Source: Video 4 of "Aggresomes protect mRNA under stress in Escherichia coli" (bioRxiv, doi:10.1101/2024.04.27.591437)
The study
The authors stress live E. coli in ways that lower ATP (arsenite, HokB toxin, starvation) and ask how mRNA relates to aggresomes, membraneless protein-rich droplets in the bacterial cytosol.

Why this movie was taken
It belongs to the set filmed without arsenite (Videos 1-4), the comparison for arsenite-treated cells. A chosen transcript carries eight copies of the Pepper RNA aptamer, which fluoresces when it binds the dye HBC530; this is most likely the cyan signal. The strain also carries HslU-mCherry, an aggresome marker shown in magenta in the related figure. One cell is shown in one panel; the yellow dashed line marks the cell outline. The method is given as time-resolved structured illumination microscopy. Ten frames; no clock is printed and the interval is not stated for this movie. The first frame has a white scale bar with no length printed. The transcript is probably mukF, judging by the order in the text, but the caption does not say.

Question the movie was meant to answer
How is the labelled mRNA distributed in a cell without arsenite, and does this change over time?

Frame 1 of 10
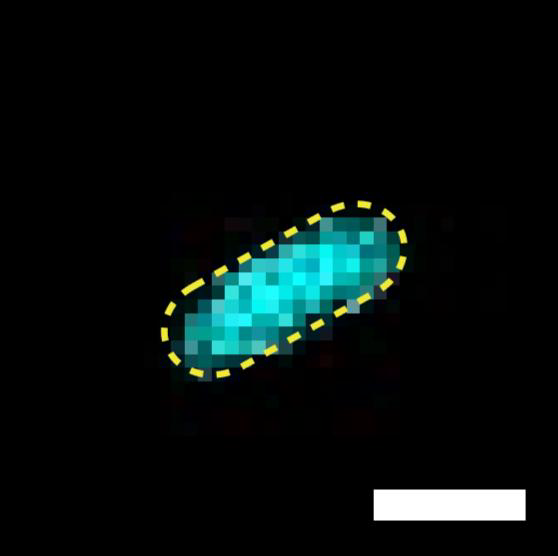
This E. coli cell is keeping its labelled transcript, probably mukF mRNA, spread through the cytosol rather than gathered into one body. Each transcript carries eight Pepper aptamers that light up when they bind HBC530, so the signal most likely reports where the RNA is; unbound dye background could add a diffuse share. The Pepper signal fills most of the rod and is strongest along its long axis, with uneven brighter patches toward the middle. It fades at the poles and sides, partly because a rounded cell is thinner there. The patches may be clusters of transcripts, local crowding around the nucleoid or photon noise, and one frame cannot separate these.

In growing bacteria, mRNA is usually made at the nucleoid, loaded with ribosomes and degraded within minutes, so a pool like this normally turns over constantly. When ATP falls, proteins can condense into aggresomes, which HslU-mCherry marks. Here HslU-mCherry is probably not displayed at all: even its diffuse cytosolic signal is missing, although an arsenite movie of the same set shows that signal from its first frame. The cell therefore cannot tell us whether an aggresome is present. What it can show is whether the transcript, without arsenite, stays dispersed or gathers into a lasting focus.

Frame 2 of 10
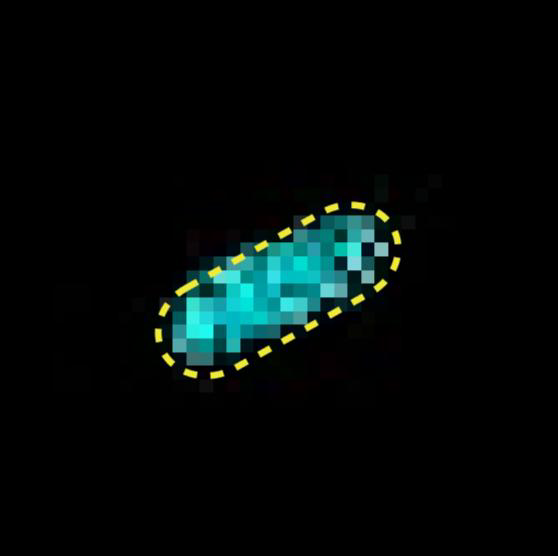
The cell still holds its Pepper-tagged mRNA as a dispersed pool, and the uneven patches of the first frame are not fixed in place. The broad maximum along the middle has weakened, and the strongest patch now lies near one pole, with smaller ones scattered along the rod. A stable RNA body would be expected to stay compact from frame to frame, so this fits better with transcripts moving, being made and being degraded, although photon noise could produce much of the same reshuffling: neighbouring points now differ more from each other than they did before.

The mid-cell Pepper signal is also dimmer. Loss of RNA is one explanation, but bleaching, a focus shift or the slight displacement of the cell are equally plausible after a single interval. Near the opposite pole, isolated pale points alternate with black ones. Their paleness is probably a colour-compression effect at isolated bright points, so I would not read it as HslU-mCherry or an aggresome. The polar patch needs to persist before it means RNA accumulation.

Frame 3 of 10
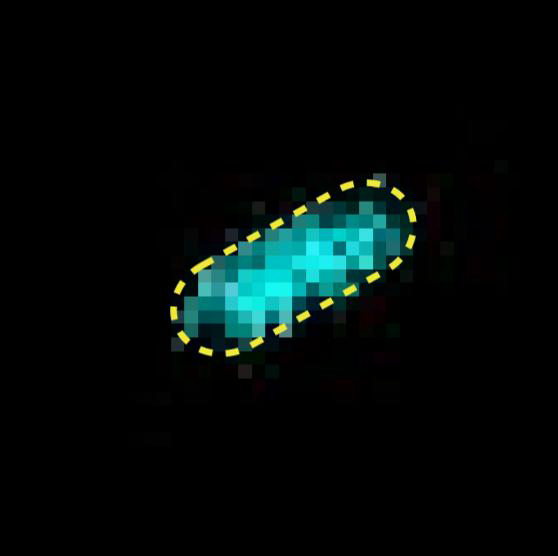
The cell has not kept the polar accumulation of the last frame: that pole is now dim, and the Pepper-tagged mRNA is again strongest along the central part of the rod. The polar patch therefore fails the persistence test and gives no evidence of a lasting RNA body. Mid-cell Pepper signal has also partly recovered, so steady bleaching or net RNA loss cannot by itself explain the earlier dimming; movement of transcripts, a focus change or noise fits better.

The RNA signal can be seen as two broad, loosely joined maxima flanking mid-cell, but the dip between them is only about a tenth and is smaller than the scatter between neighbouring points. RNA distributed around segregating nucleoid lobes could give such a pattern, but with no DNA label and so shallow a dip this is only a guess. The pale points near the opposite pole have not held together either, as expected if they were noise.

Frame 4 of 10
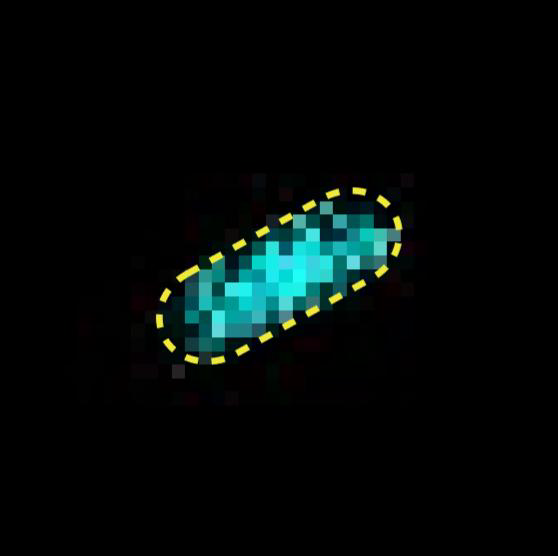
The cell is still redistributing its Pepper-tagged mRNA without packing it into a lasting body. The two weak maxima that flanked mid-cell have given way to one broad, ragged maximum across the middle, with isolated brighter spots toward both poles. This weakens my guess about segregating nucleoid lobes: lobes that had begun to separate would not normally rejoin, so a two-part RNA pattern shaped by them should have lasted.

The central maximum is about half again as bright as the two halves of the cell, but it spans much of the cell's width and has uneven edges, which suits a fluctuating pool better than a compact droplet. In rapidly growing E. coli, ribosome-loaded mRNA diffuses at about 0.02 µm²/s (PMC4488752), enough to cover roughly a micrometre in some tens of seconds, and free mRNA should move faster. Movement alone could therefore reshuffle the pool, but without the frame interval I cannot separate it from synthesis, decay or noise. The signal is as grainy here as at any earlier point, which favours a large share of noise.

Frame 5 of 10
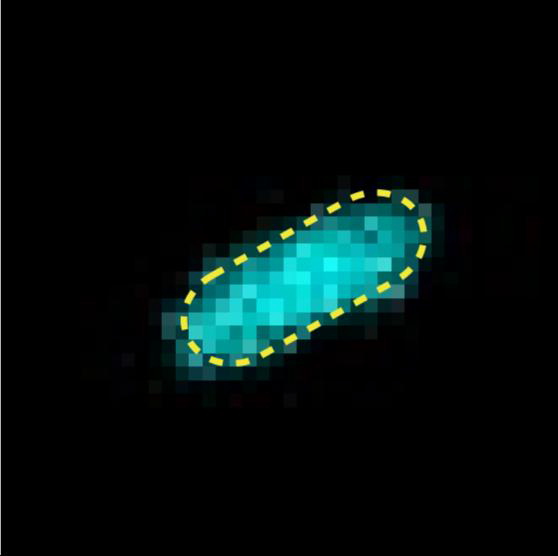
The cell's Pepper-tagged mRNA now appears as a nearly continuous pool from pole to pole, more evenly spread than at any earlier point. The ragged central maximum has flattened into a broad band along the long axis, and the dark gaps that separated it from the polar spots have filled. Transcripts that diffuse freely, without a lasting anchoring site, would be expected to sample the cytosol this way, so the clumps of the last frame were probably passing fluctuations or noise rather than RNA bodies.

The larger event is that the whole labelled region has expanded in one interval: it is about a fifth longer and a quarter wider than in the last frame, its summed signal is up by about half, and it spills past an outline that has kept its size. A burst of synthesis could raise the RNA but would not widen the cell, and growth would normally lengthen a rod without widening it. A change in focus or display scaling is the simplest reading, and the blur would also account for some of the smoothing, so I would not infer new transcription.

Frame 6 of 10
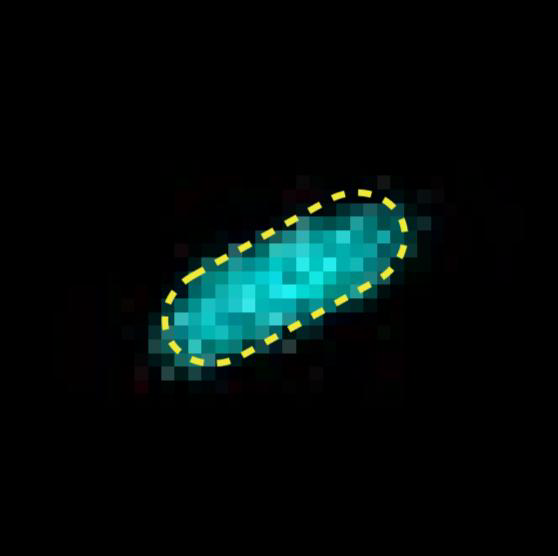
The cell keeps its Pepper-tagged mRNA dispersed from pole to pole for a second frame running, so the even spread has lasted longer than any single bright patch so far. The pool is almost as smooth as before and its fine pattern is partly retained, with the brightest spots still near mid-cell. They remain embedded in intermediate signal, which suits a fluctuating pool rather than a droplet. The signal is somewhat dimmer, by about a seventh in total, and this is within the earlier fluctuations, so I would not read it as mRNA decay.

The labelled region stays longer and wider than in the first four frames, although it has shrunk slightly since the last one, and it still spills past the same pole. An off-centre outline explains why the spill favours one pole, but not why the region itself is larger. The change seen at the last step therefore persists, as a maintained focus or display difference would, and cell lengthening could contribute.

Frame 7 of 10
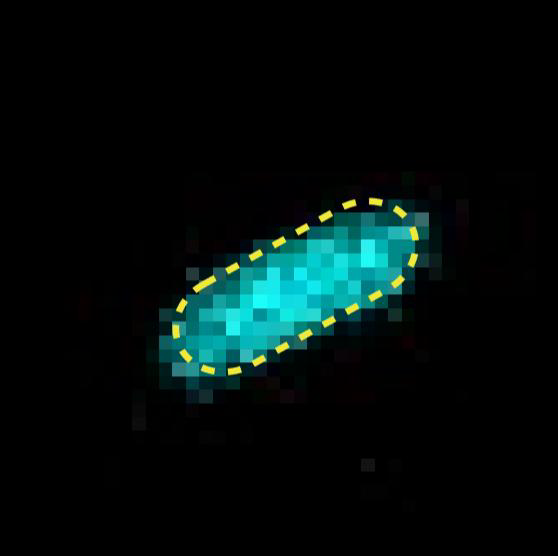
The cell's Pepper-tagged mRNA stays dispersed for a third frame, and its axial signal has brightened again. That recovery supports reading the last dimming as fluctuation rather than mRNA decay. New transcription could add RNA, but focus or photon noise explains an equally reversible change just as well.

Within the pool, the strongest patch now sits slightly off mid-cell, toward the pole where signal spills past the outline, and a small separate spot has appeared toward the other pole. Both have intermediate signal around and between them, unlike RNA drawn out of the cytosol into a droplet.

What does recur is a brighter axis with dimmer sides and poles, probably reflecting the thickness of a rod filled with mobile RNA. The RNA-filled stretch is also about a tenth longer than in the last frame, with no further gain in width. Lengthening without widening is how a growing E. coli rod changes shape, but a tilted cell settling flatter would look the same, so elongation is only a possibility here.

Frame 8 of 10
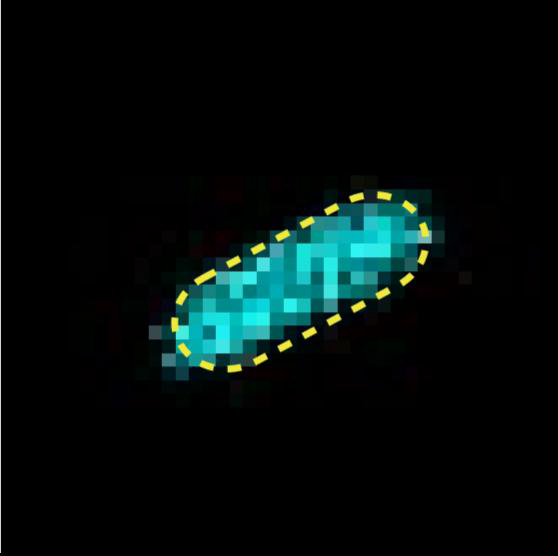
The cell's Pepper-tagged mRNA is still dispersed along the whole rod, but the off-centre maximum of the last frame has broken up. Small bright spots now lie in both halves of the cell and toward both poles, and mid-cell is slightly dimmer than the halves. Transcripts leaving the centre would give this pattern, as would fewer photons, since the pool has turned clearly grainier and bright and dark points now sit side by side.

Several of the strongest spots lie close to one side of the drawn outline, but across the cell's own axis the signal is nearly symmetrical, with a flat centre and dim sides. The outline has been redrawn slightly larger here and sits off-centre, so the apparent side bias is not evidence that RNA is anchored at the envelope. Ribosome-loaded mRNA is enriched outside the nucleoid in rapidly growing E. coli (PMC4488752), but the mid-cell maxima of earlier frames argue against a stable exclusion pattern here.

The RNA-filled stretch is the longest so far, about a quarter longer than in the first four frames, while its width is falling back. None of the RNA spots has yet lasted.

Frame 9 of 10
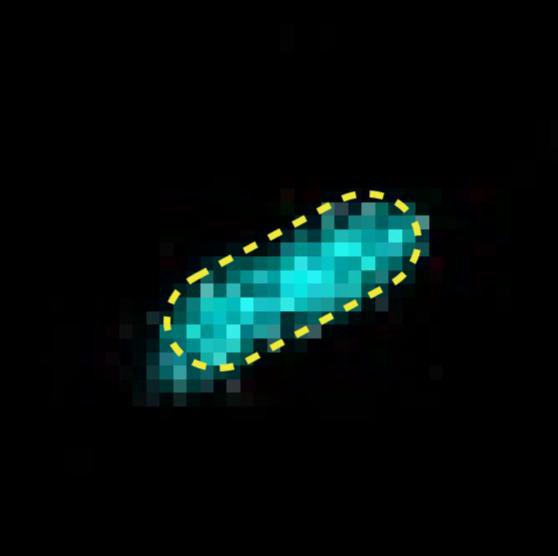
The cell's Pepper-tagged mRNA has gathered signal back around mid-cell, and the scattered spots of the last frame have not lasted. The strongest region now runs from mid-cell into one half, while a weaker, broader patch occupies the other half, with intermediate signal joining them. This is more coherent than the previous pattern, though the cell is no brighter on average, and it grades into the surrounding pool. Earlier central maxima dissolved within a frame or two, so a passing concentration of mobile transcripts or noise explains it better than a condensate.

The signal again peaks along the cell's own axis, so cell thickness remains a reasonable account of the usual pattern; the apparent change of side only follows the cell's position within its outline.

The RNA-filled stretch now reaches farther past the same pole and is about a third longer than in the first four frames, yet its width is back to their level. A focus change would be expected to alter both dimensions, so this fits a lengthening cell, or one that has settled flatter, better than blur. The transcript occupies the added length rather than staying behind at mid-cell.

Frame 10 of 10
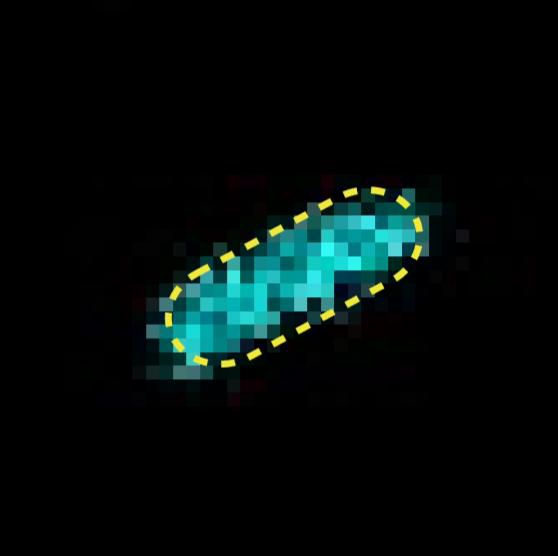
The cell ends the movie with its Pepper-tagged mRNA still dispersed from pole to pole. The coherent mid-cell maximum of the last frame has broken into patches in both halves, with another near the pole where signal spills past the outline, and intermediate signal joins most of them. The earlier central maximum therefore did not mature into an RNA body. Mobile transcripts, a shift in focus and photon noise remain possible causes. One side of the outline again looks empty, but the signal is centred on its own axis, so this reflects outline placement rather than RNA anchored at one side.

Across ten frames, the cell shows no progressive RNA gathering and no clear RNA loss. The RNA-filled stretch ends about 30% longer than in the first frame at nearly the same width. Its average brightness is about a sixth lower, while the summed signal is roughly unchanged (about 10% higher), as expected if a similar amount of RNA spread through a longer cell. A tilted cell settling flatter would give the same result, and part of the lengthening came in one abrupt step.

This fits a cell without arsenite keeping its transcript in the cytosol. However, HslU-mCherry appears not to be displayed, diffuse unbound dye could hide part of the RNA pattern, and the unknown interval prevents any estimate of mobility, growth or turnover.

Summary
This E. coli cell keeps a Pepper-tagged transcript, probably mukF mRNA, spread through its cytosol for all ten frames; times can only be given as frame numbers. In growing bacteria, mRNA is generally made at the nucleoid, translated and degraded within minutes, so a steady pool can hide constant turnover. The pool is strongest along the cell axis in frame 1, has a ragged central maximum in frame 4, spreads almost evenly from pole to pole in frames 5-7, turns patchy with spots in both halves in frame 8, briefly regathers around mid-cell in frame 9, and is patchy again in frame 10. No patch clearly persists or sharpens, and intermediate signal surrounds most of them. Mobile transcripts would behave this way, but photon noise and focus changes could cause much of the reshuffling. The RNA-filled stretch also lengthens, by about 30% from frame 1 to frame 10, with little net change in width and no clear change in total signal. HslU-mCherry appears not to be displayed, since not even its diffuse signal is visible, so the movie cannot say whether an aggresome is present.

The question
Without arsenite, the labelled mRNA in this cell is dispersed from pole to pole. Its fine pattern changes between frames, but it shows no trend toward a lasting focus and no clear loss. The movie answers the question partly. Frames 5-7 show the dispersed state best; frames 4, 8 and 10 show the changing patches; frames 1 and 10 show that the pool remains distributed from start to end. The arsenite-free cells in Videos 1 and 3 also keep a dispersed pool; the Video 2 cell is dimmer and grainier, also without a lasting focus. In the arsenite set, the Video 8 cell gathers its RNA signal into polar foci while the rest empties, so a real focus looks quite different from these patches. The limits are one cell, coarse sampling, an unknown interval, possible unbound-dye background, no visible aggresome marker and an uncertain transcript identity. The movie alone cannot show what arsenite changes, nor measure mobility or turnover.

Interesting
First, the mid-cell region is rarely depleted of Pepper signal. The transcript may enter the nucleoid rather than staying in ribosome-rich regions around it; in other E. coli work, mRNAs for cytoplasmic proteins are spread throughout the cytoplasm (PMC4874777). Confidence is low, because cell thickness and unbound dye also fill the centre. A DNA stain, a cytosolic volume marker and an aptamer-free strain would test this.

Second, the RNA-filled stretch is about a fifth longer in frames 5-7 than in frames 1-4, and about a third longer in frames 8-10. It is also wider in frames 5-7, which suggests a focus or display change, but the width then returns while the extra length stays. The cell may be elongating with its RNA filling the new length, or a tilted cell may be settling flat. Confidence is low to moderate that the change is more than blur, and low that it is growth. A membrane dye, a focal series and a stated interval would decide.

Third, the pool is smoothest in frames 5-7, when the signal is also widest, and grainier in frames 1-4 and 8-10. Short-lived RNA clusters are possible, though blur and noise are likelier: the patches show almost no frame-to-frame memory, apart from a weak likeness between frames 5 and 6. Faster imaging, compared with fixed cells and rifampicin-treated cells, would separate noise, motion and synthesis.

